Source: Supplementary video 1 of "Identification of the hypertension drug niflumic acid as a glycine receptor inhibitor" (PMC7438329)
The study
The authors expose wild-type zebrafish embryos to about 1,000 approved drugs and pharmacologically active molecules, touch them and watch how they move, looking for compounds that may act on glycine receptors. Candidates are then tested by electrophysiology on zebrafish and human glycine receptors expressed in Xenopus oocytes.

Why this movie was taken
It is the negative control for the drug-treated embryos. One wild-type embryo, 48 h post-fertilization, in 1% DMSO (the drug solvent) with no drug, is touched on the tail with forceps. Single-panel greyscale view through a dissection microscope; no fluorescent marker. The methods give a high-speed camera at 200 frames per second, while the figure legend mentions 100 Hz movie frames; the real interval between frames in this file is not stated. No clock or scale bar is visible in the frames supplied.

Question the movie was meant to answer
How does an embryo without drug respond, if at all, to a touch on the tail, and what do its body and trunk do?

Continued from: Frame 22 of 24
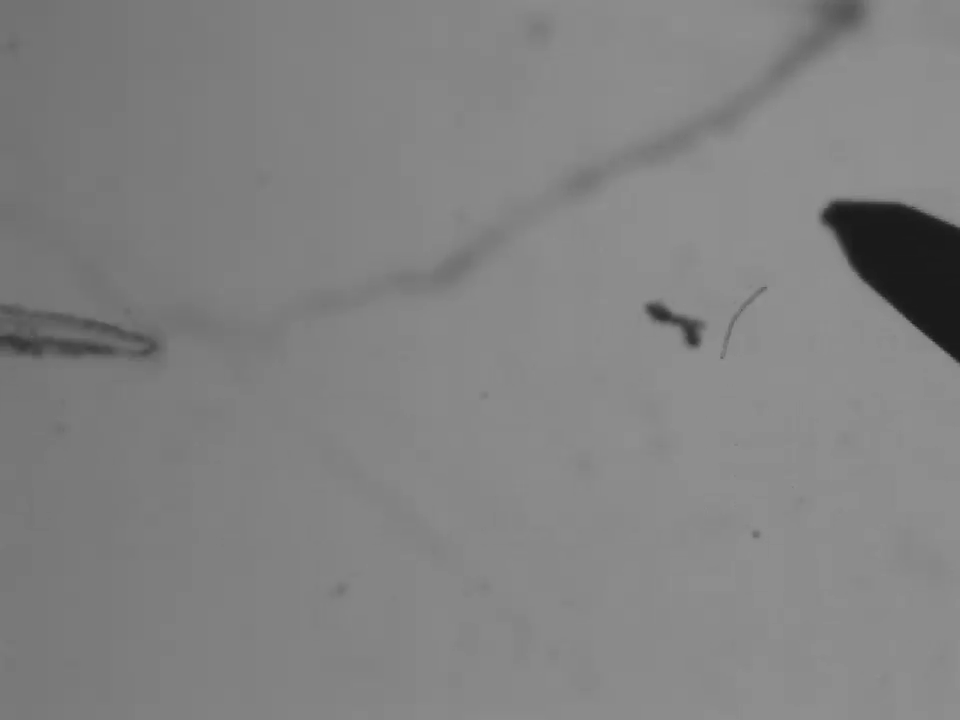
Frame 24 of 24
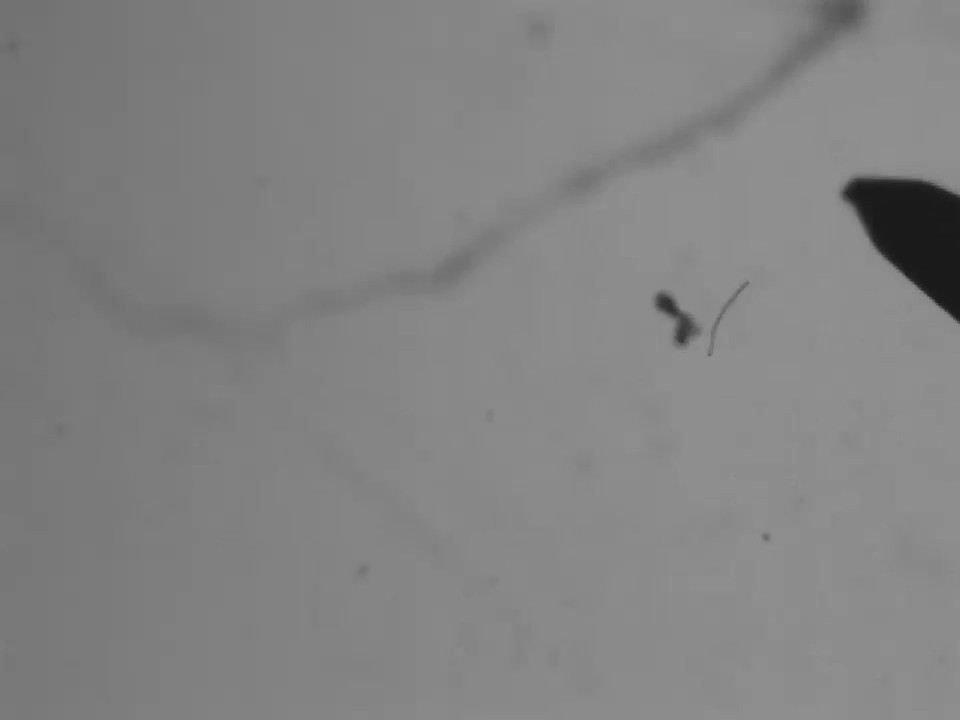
The embryo carries its tail out of view, so the touch response has taken it completely away from the stimulus. Nearly all of the remaining tail leaves in one frame step, with only what is probably the tip still at the edge, and then that goes too. In that step the tip travels nearly a quarter of a body length, about as fast as the body advanced earlier, so the swim shows no sign of slowing. The tip leaves almost in line with the straight tail. This fits a mid-stroke pass better than a glide, because in other work beat-and-glide swimming appears only at 4-5 days, after a stage of longer bursts (PMC7029186); whether muscle is still contracting cannot be seen. A speck behind the embryo drifts backward while debris near the forceps turns, perhaps in its wake, though the withdrawing forceps also stir the water.

Overall, the drug-free embryo rested until touched, then bent, re-extended and swam off with bends that reversed about every two frames. This is the baseline expected if commissural glycinergic inhibition keeps left and right muscle out of phase, but the movie does not test glycine receptors directly. Tail-beat frequency in hertz, the side of each bend and the end of the swim remain unknown.

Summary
Touch on the tail triggers a spinal and hindbrain circuit that bends the trunk with axial muscle and drives swimming. From other work, Rohon-Beard neurons detect the touch, glutamatergic neurons excite motor pools, and commissural glycinergic neurons silence the opposite side; the isolated spinal cord can produce the first flip, but swimming mostly needs the hindbrain (PMC4925712). Real times are unknown, so I use frame numbers.

The embryo rested with a straight trunk while the forceps approached (frames 1-8). Contact began around frames 9-10, and the tail and then the whole body gave way through frame 12. The first clear active response came at frame 13, when the body lost about a quarter of its projected length and left the forceps. It partly re-extended at frame 14, bent strongly again at 15 with the head turned relative to the trunk, and partly extended at 16. Up to then the yolk had advanced only about an eighth of a body length. From frame 17 the whole embryo moved an eighth to nearly a quarter of a body length per frame while its tail bend reversed every two frames, each new bend appearing in the trunk before the tail (frames 18 and 20). It had left view by frame 24.

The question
The embryo without drug responds to tail touch with strong bends, partial re-extension and forward swimming that carries it away. The movie answers this clearly for the overall behaviour: rest in frame 1, displacement by the forceps in 12, active bending in 13-16, and propulsion with reversing bends in 17-22. It answers only partly how the trunk bends. Frame 15 strongly favours one-sided contraction, and rapid recovery and thrust argue against sustained bilateral contraction. The strychnine-treated embryo of the same study shortens by only about 8% as its tail stays nearly straight, holds that for many frames and stays where it is. The quarter lost here in one frame is therefore mostly a bend seen end-on, though side view and body roll hide left and right, and brief co-contraction at frame 13 cannot be excluded. The response follows contact by about three or four frames, and a tail beat takes about four. That beat is near 25 Hz at 100 frames per second, close to the 30 Hz known for this age, or 50 Hz at 200. Glycine receptor function is not measured, and this is one embryo.

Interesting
First, the embryo escapes close to its original heading despite large early bends. In other work, more posterior Rohon-Beard neurons evoke smaller turns (PMC4904276), which suits a stimulus from behind; successive bends may also cancel. I am moderately sure of the heading, but unsure of the cause. Dorsal high-speed tracking after head and tail touch, with and without Mauthner ablation, would test it.

Second, the embryo begins on its side, rolls during the bends, and returns close to profile while swimming (frame 17). It may propel itself before it can control posture, since vestibular balance and the swim bladder mature later. I am fairly sure of the posture, but the explanation is a guess. Two-camera filming from 2 to 5 days, with otolith mutants, would help.

Third, the pushed trunk first curves, then straightens while the head drops abruptly and the tail rises further than the forceps travel (frames 10-12). Notochord recoil could explain this, but so could the first muscle activity one frame before the clear bend. Repeating the push in paralysed embryos and in notochord-vacuole mutants would separate them.

